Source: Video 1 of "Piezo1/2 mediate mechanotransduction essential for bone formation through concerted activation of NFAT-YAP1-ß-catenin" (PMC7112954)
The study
The authors delete the mechanosensitive, calcium-permeable channels Piezo1 and Piezo2 in mouse limb and bone-forming cells, and use cultured primary mouse bone marrow stromal cells (BMSCs) to study how mechanical force is sensed.

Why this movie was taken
To follow intracellular calcium in BMSCs subjected to fluid shear stress (label "FSS"). Left, "Wild type": cells from control PC::G5-tdT mice. Right, "Piezo1 KO": cells from Piezo1 fl/fl; PC::G5-tdT mice. Both were infected with Ad-Cre virus, which switches on the reporter and, on the right, also deletes Piezo1. Green is GCaMP5G, a calcium indicator that is brighter when calcium rises; the tdTomato also expressed is not shown. Fluorescence microscopy at about 25°C, one image every 5 s, 30 images; printed imaging duration 150 s. The file has more frames than that, so images may be repeated or blended. No scale bar; the exact moment shear was applied is not stated.

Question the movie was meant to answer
How does the calcium signal behave over time in control and Piezo1-deleted cells subjected to fluid shear stress?

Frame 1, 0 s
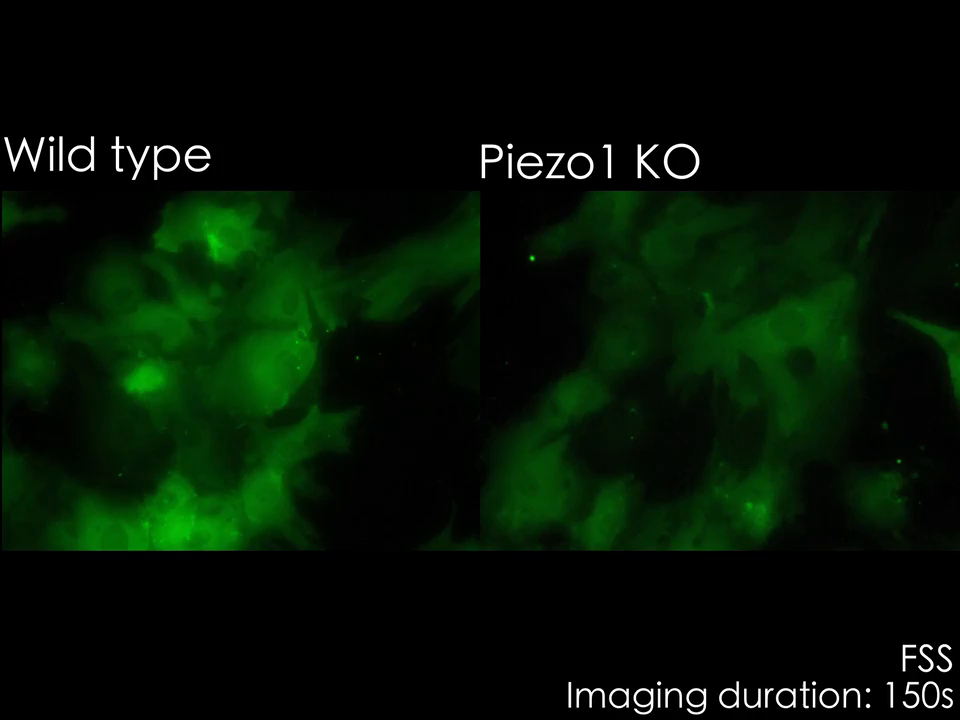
Bone marrow stromal cells, adherent progenitors that can become osteoblasts, are spread here in overlapping, flattened sheets. Such cells normally hold cytosolic calcium near 100 nM against roughly millimolar calcium outside, so opening even a few channels can raise it sharply. Piezo1 is a trimeric channel that opens when membrane tension rises, as fluid shear can make it do; the entering calcium may be amplified by release from the endoplasmic reticulum or by ATP signalling between cells, then pumped away. Comparing control cells with cells in which Cre has deleted Piezo1 asks how much of the shear response needs this channel.

In this first image, most cells of both genotypes show dim, diffuse GCaMP5G signal through the cytoplasm, with darker oval nuclei because the indicator is largely excluded from them, which is compatible with low calcium. A few control cells are brighter, including a compact one in the middle of the group and a cluster at its lower edge. They may already have raised calcium, but they could equally be thicker or carry more indicator, and the dimmer knockout field has the same ambiguity. One image cannot separate these, nor show whether flow has begun; the informative measure will be each cell's change from its own starting level.

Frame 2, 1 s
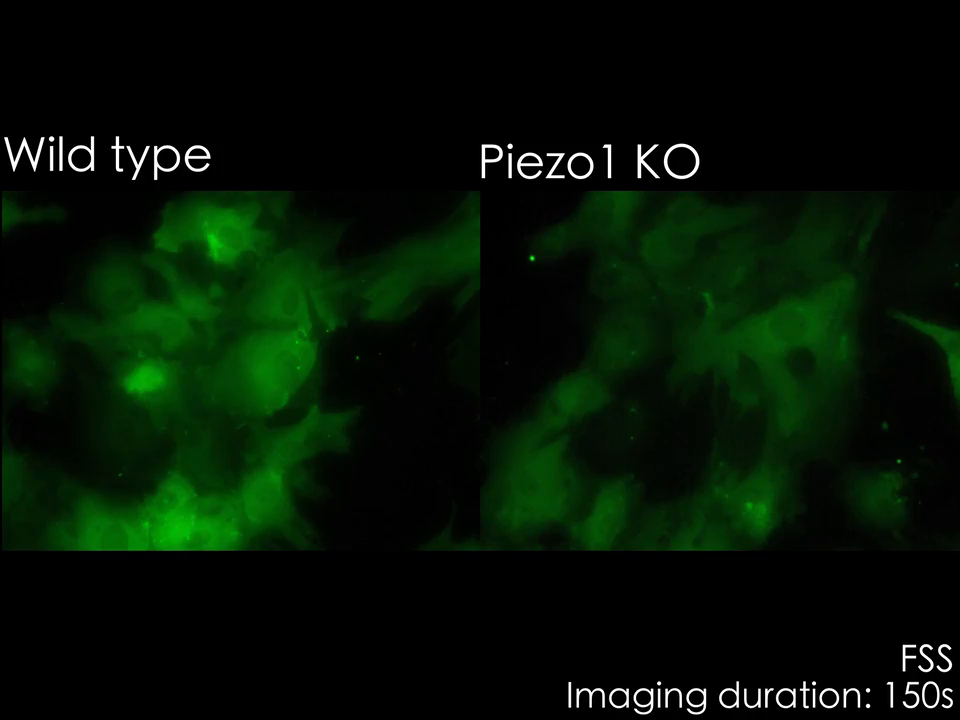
The cells' calcium cannot be followed over this second, because images were acquired only every 5 s and this frame shows the first one again. The unchanged GCaMP5G signal in control and Piezo1-deleted cells is therefore not evidence that calcium was steady.

The bright compact control cell and the lower cluster could be holding a raised level, passing through a brief spike, or simply be thicker or richer in indicator. Piezo1 currents in other cells begin within milliseconds of force, so an opening and its first calcium entry could fall entirely between two such images. Flow may also not have reached the cells yet. The one image available serves as each cell's provisional baseline, with no measure of how much that baseline wanders before shear.

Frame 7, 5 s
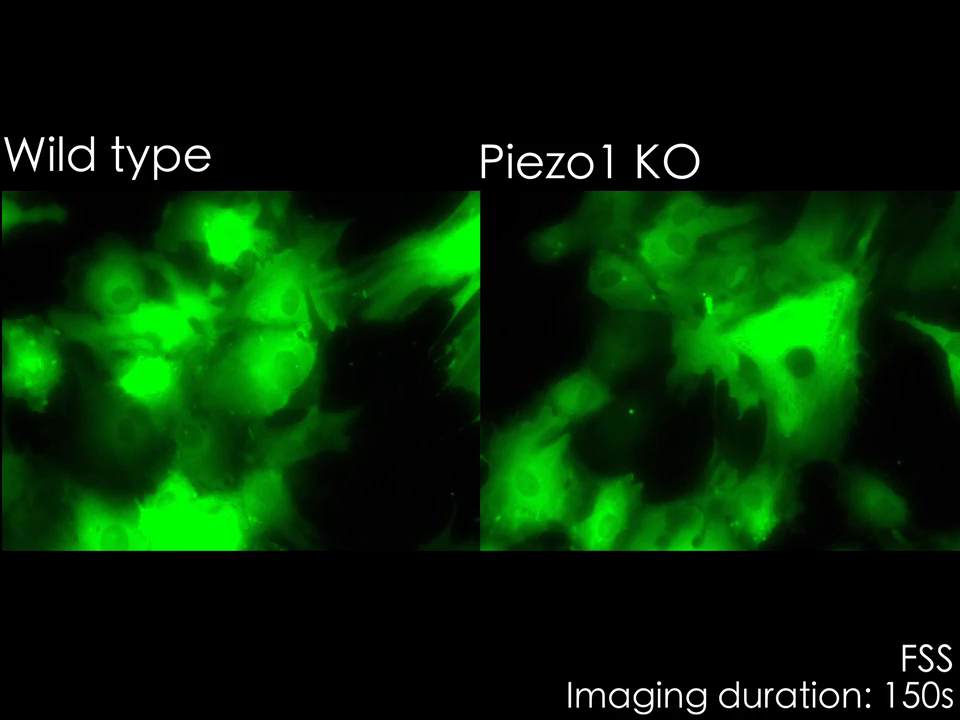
Calcium has risen in many cells of both genotypes, so losing Piezo1 has not abolished the response. Control cells brighten about 1.4- to 4.6-fold over their starting GCaMP5G signal, with the compact central cell, its neighbours, the upper cell, the lower cluster and the elongated edge cell among them. Most knockout cells climb comparably, about two- to more than threefold, including the large spread cell, the lower cells and the process at the far edge. Gains are uneven: the angular control cell above the cluster and a knockout cell nearest the control panel change little, which argues against a simple exposure change. Loose specks have also vanished or moved, compatible with flow having started.

Near-simultaneous rises in separated cells fit a shared stimulus better than a slow cell-to-cell wave, although these samples could miss a fast one. Control cells may admit calcium through Piezo1, with store release amplifying it. Knockout cells may use Piezo2, TRPV4 or ATP-activated receptors, or retain some Piezo1; in the osteoblast line MC3T3-E1 the calcium response to flow needed TRPV4 but survived Piezo1 knockdown (PMC6801562). Control cells reach higher display levels because they started brighter. Saturation hides the tallest peaks, but where it is absent the knockout's relative rise is no smaller.

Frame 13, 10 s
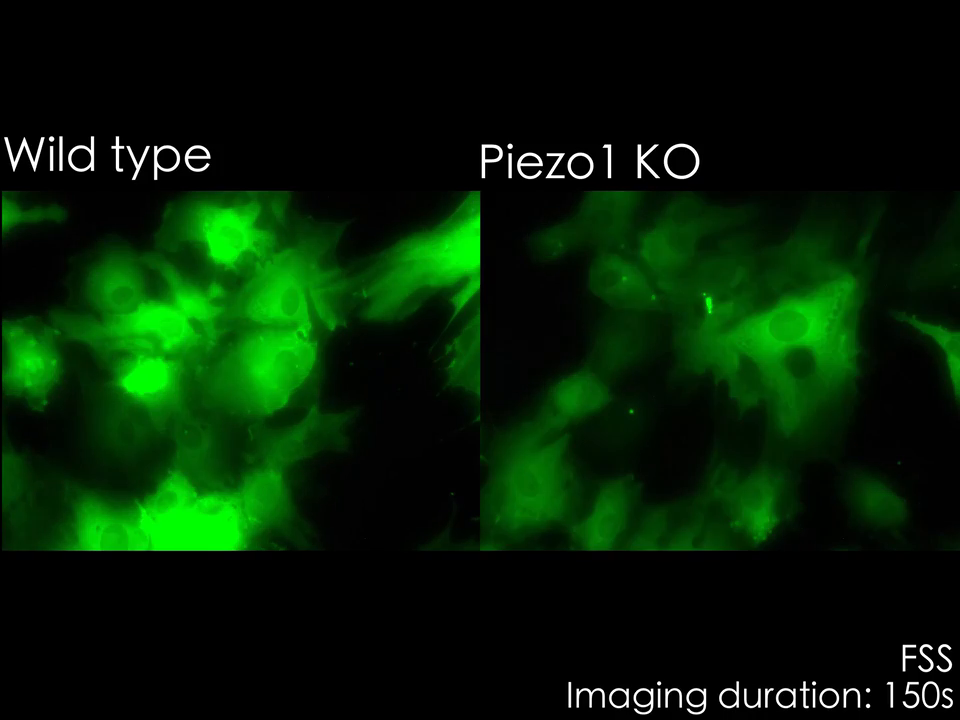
Most Piezo1-deleted cells are now clearing their calcium rise, while control cells keep nearly all of theirs. Among cells that never saturated, knockout cells at the lower and upper edges retain only about 10-30% of their gain, whereas comparable control cells retain more than 80%. The large knockout spread cell drops out of saturation, revealing its nucleus; the process at the edge falls by about a fifth and the bright debris hardly changes, so a simple exposure loss is unlikely. Control nuclei emerge in the upper cell and lower cluster, but the compact central cell stays saturated. The elongated control cell behaves differently along its length: its outer end starts to fade while the part nearer the group is still gaining, so calcium probably spreads inward through it, by diffusion or regenerative release.

Calcium pumps and exchangers in the plasma membrane, with SERCA refilling the endoplasmic reticulum, probably outpace entry once the knockout's brief influx or store release ends. Controls may sustain entry through Piezo1, directly or by prolonging store and ATP signalling. So Piezo1 may matter more for maintaining this response than for starting it. The contrast holds in cells that never reached saturation, so clipped peaks alone do not create it.

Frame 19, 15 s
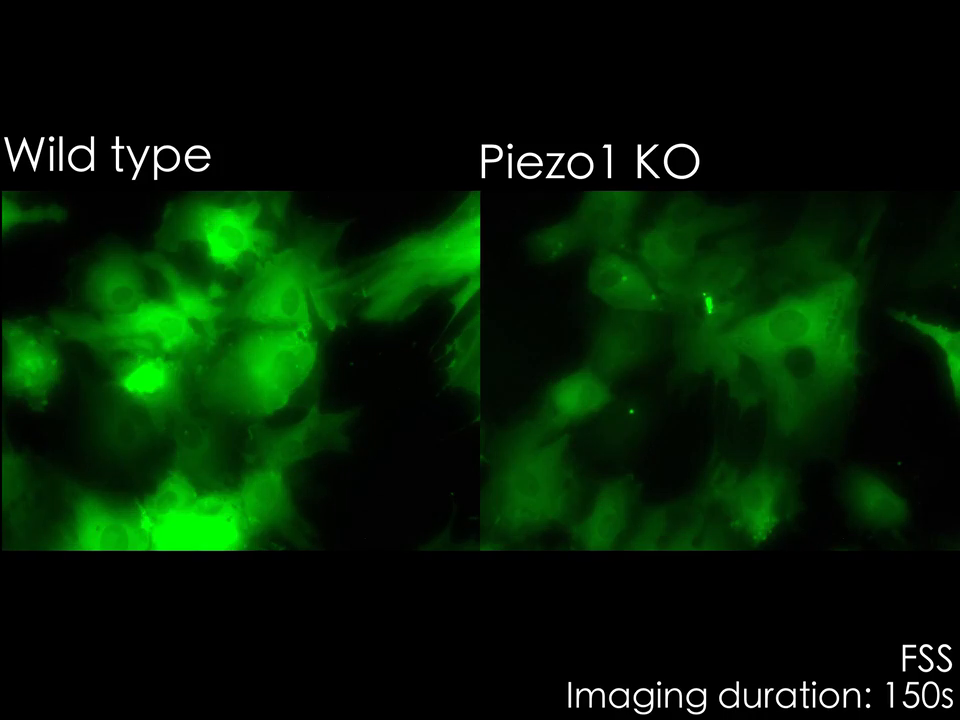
Both genotypes are clearing calcium, but the knockout is much further along. GCaMP5G falls in the control elongated cell at the edge, the upper cell and the central group, and the saturated areas of the compact cell and lower cluster shrink; unsaturated control cells still hold about two-thirds of their gain. In the knockout, the large spread cell loses a quarter of its signal and the lower cells come close to their starting level, though the spread cell remains clearly brightest. Several other knockout cells brighten instead: the small rounded cell, the isolated cell, the edge process and the cells nearest the control panel gain about 10-25%.

Those gains could be late or renewed calcium entry, though the cell-free area beside some of them also lifts slightly, so uneven light may contribute. The opposite changes mean recovery is set cell by cell rather than by a field-wide loss of light. The control decline takes many seconds, so it probably reflects removal by pumps and exchangers, slowed at 25°C, against shrinking entry. Canonical Piezo1 currents inactivate in under 20 ms (PMC6128688), too fast to pace this fall by themselves, although Piezo1 inactivates slowly in some cells. Emptying stores or fading ATP could pace it instead.

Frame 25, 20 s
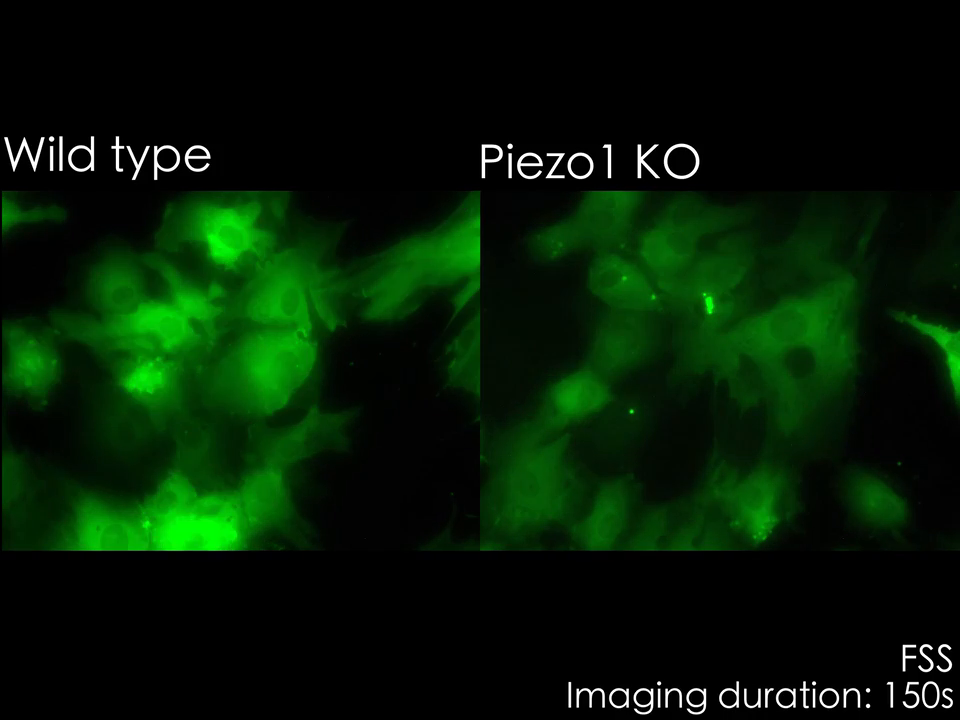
Control cells are now well into calcium recovery, with removal outpacing entry in nearly all of them. The compact central cell falls out of saturation and the lower cluster mostly does, while GCaMP5G drops by almost a third in the elongated edge cell and by about a tenth in the upper cell. Broad, flat control cells beside the centre fall by a similar fraction and have lost about half their gain. The compact cell now shows bright granules, probably surface blebs or vesicles rich in indicator, so part of its brightness may reflect its shape rather than calcium. Leakage of indicator from a damaged cell could add to its fall, but would not explain the dimming in other cells.

Among Piezo1-deleted cells, the large spread cell still clearly declines, yet others go the opposite way: the cells nearest the control panel, the upper cells and the edge process brighten by about 15-25%, and the granular cell at the lower edge starts to climb. A slow second calcium rise in these cells is possible. A small lift in the cell-free area on the same side suggests that light or background handling also contributes. The knockout has therefore lost its first shared transient, but its cells are not all at rest.

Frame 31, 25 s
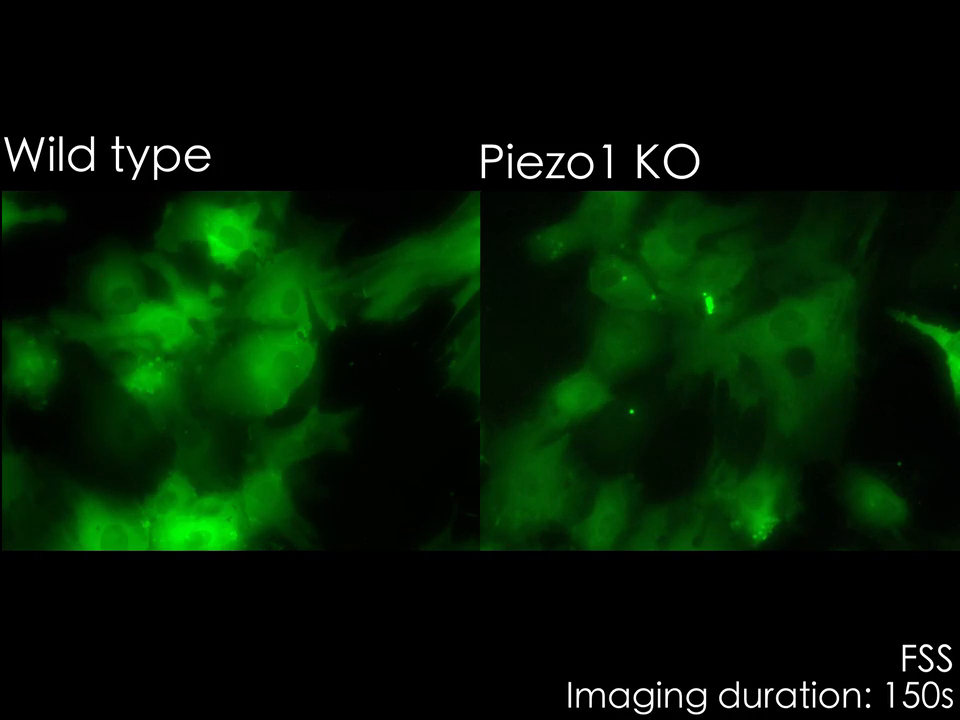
Control cells are still lowering their calcium, and they do so across the whole group. GCaMP5G drops in the upper cell, the elongated edge cell, the broad flat cells and most steeply in the compact central cell, and the lower cluster leaves saturation, so a nucleus shows where the signal was clipped. The compact cell is already close to its starting level. It keeps its granules as its signal falls, which fits indicator-rich blebs on an attached cell better than rupture.

Among Piezo1-deleted cells, the large spread cell dims a little more while the granular cell at the lower edge keeps climbing, by about a tenth, most in its granule-rich end. Most others barely change; the bright edge process stays steady, arguing against strong bleaching there. With entry or store release waning, pumps and exchangers probably dominate in controls, whereas the granular knockout cell may be admitting or releasing calcium again, or bringing its granules into focus. Flow may be continuing while the cells adapt, or may have stopped; the movie does not say which.

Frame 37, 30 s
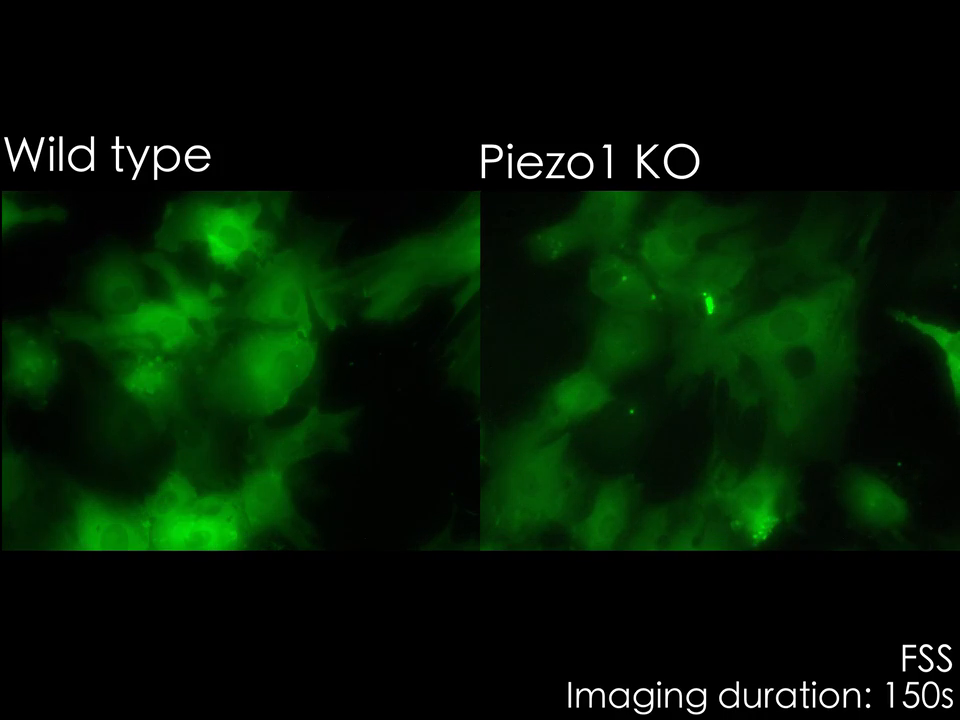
Control cells are still removing the calcium they gained. GCaMP5G falls by about a fifth in the elongated control cell at the edge and in the compact central cell, which drops below its own starting level, with smaller losses in the upper cell, the broad flat cells beside the centre and the lower cluster. The cells keep their outlines, so they are not visibly retracting or detaching. The elongated cell's fast loss could reflect a thin shape, with much pump-bearing membrane for its volume. The compact cell's undershoot could be strong calcium removal, a change of shape with blebbing, or some loss of indicator.

Most Piezo1-deleted cells hold steady, which fits restored balance between leak and removal, but the granular cell at the lower edge rises again by about a tenth and the edge process dims. One knockout cell is therefore gaining while its neighbours rest, so calcium can climb late without Piezo1, unless moving granules account for it. Most controls recover over a longer period than the knockout's first transient, but whether Piezo1 still admits calcium or they are clearing a larger load remains unresolved.

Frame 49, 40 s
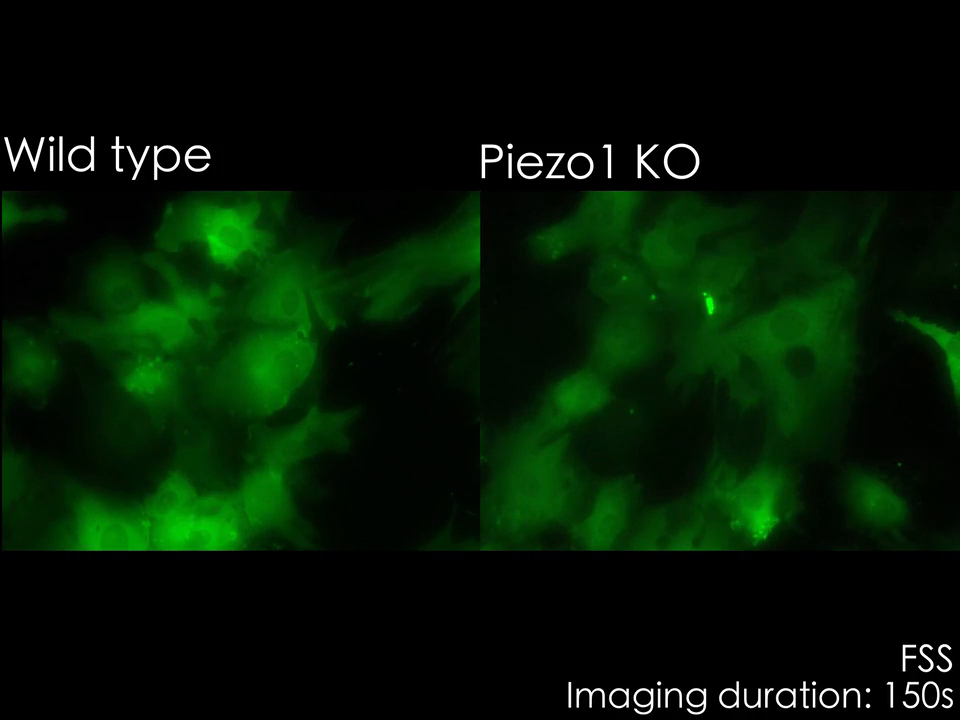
Late calcium activity appears in single cells of both genotypes while most keep recovering. In controls, the cell beside the lower cluster and the angular cell above it brighten by 35 s and a little more by 40 s, about 10-15% in all, while GCaMP5G declines in the upper cell, the central group and the lower cluster. In the knockout, the granular cell at the lower edge reaches a second peak at 35 s; its granule-rich end is then about half as bright again as at 15 s and almost matches its 5 s level, and it starts to fall by 40 s. Several upper knockout cells dim over the same period.

These opposite changes rule out a single change in illumination. Each cell may have received a new pulse of calcium through a channel, from store release, or from ATP or gap-junction signalling by cells it touches, and the knockout example shows that such a pulse would not need Piezo1. Changing shape or focus, especially of the granules, could contribute, and no ordered wave passes between cells. Recovery is therefore not simply uniform decay after one shared pulse.

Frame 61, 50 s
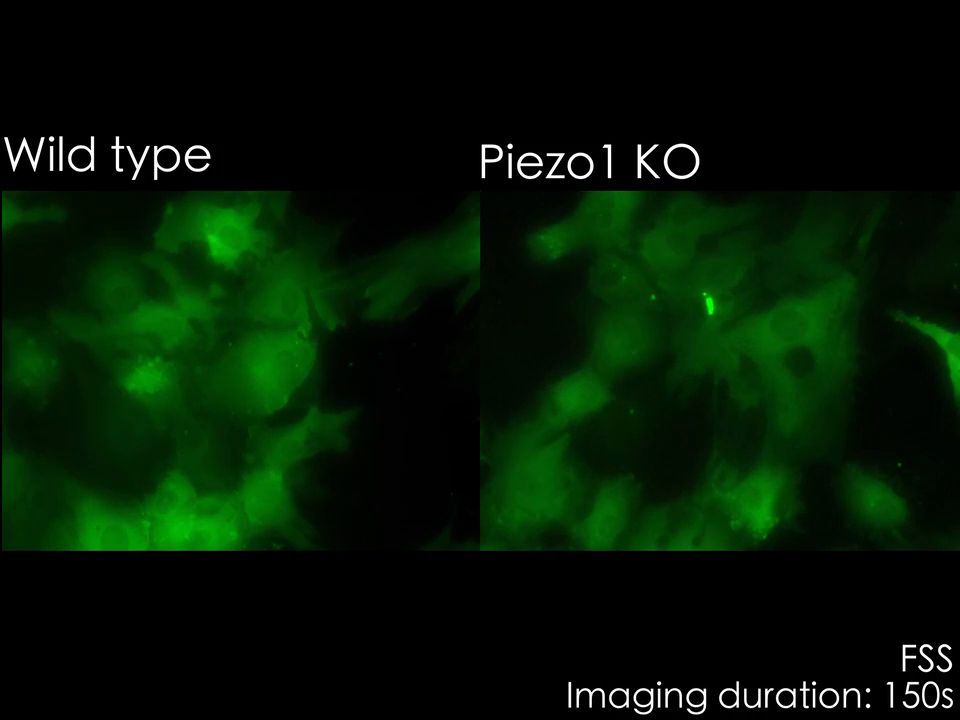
The granular Piezo1-deleted cell is ending its second rise: its granule-rich end loses about a third of its GCaMP5G signal between 40 and 50 s while its neighbours stay level. A fall this local fits calcium removal after a late pulse, although granules moving out of focus could do the same. Other knockout cells stay near steady balance.

Most control cells are still slowly lowering their calcium, including the upper cell, the neighbouring broad cells and the lower cluster, and many are now within about a tenth of their starting level. The compact central cell has stopped falling and brightens a little by 45 s and again at 50 s. The second step coincides with a lift in the cell-free area on its side of the field and a drop on the other side, where the elongated edge cell dims, so uneven light probably explains part of both changes. The cell beside the cluster keeps its earlier gain, which fits a sustained elevation better than a brief spike, with no wave between it and the compact cell. Late activity thus remains sparse and occurs in both genotypes.

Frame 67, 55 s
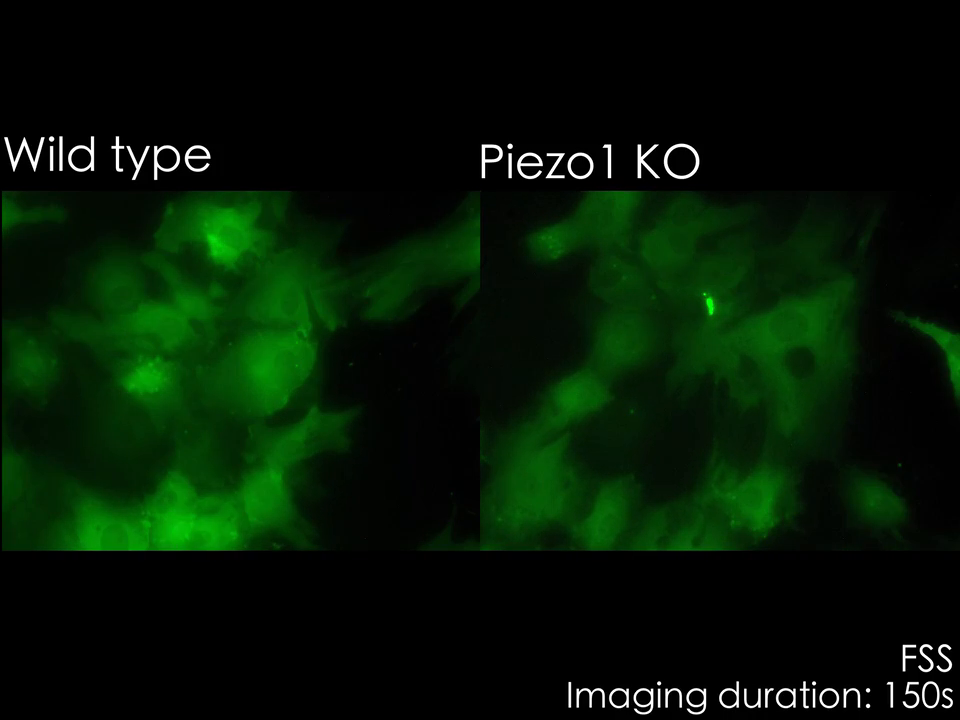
Control cells have stopped declining: nearly all of them brighten by about 5-15% in this step, including the upper and elongated edge cells, the broad cell near the centre and the lower cluster. The compact cell adds about a tenth to its small gain and is back at its starting level. Some cells may be receiving a little calcium again, through Piezo1 or other channels, store release, or ATP and gap-junction signals. Because the gain is so widely shared, and nuclei and borders look softer than before 50 s, a change in focus or light could account for most of it, and no wave links the cells.

Piezo1-deleted cells show no new rise, and the granular cell finishes its fall to near its starting level. The edge process, the isolated cell and the cell-free background on that side dim together, which points to an imaging change rather than many cells clearing calcium, so the knockout's calcium balance probably holds. The shared weak gain appears only in the control field, but it is too small and too uniform to assign to Piezo1.

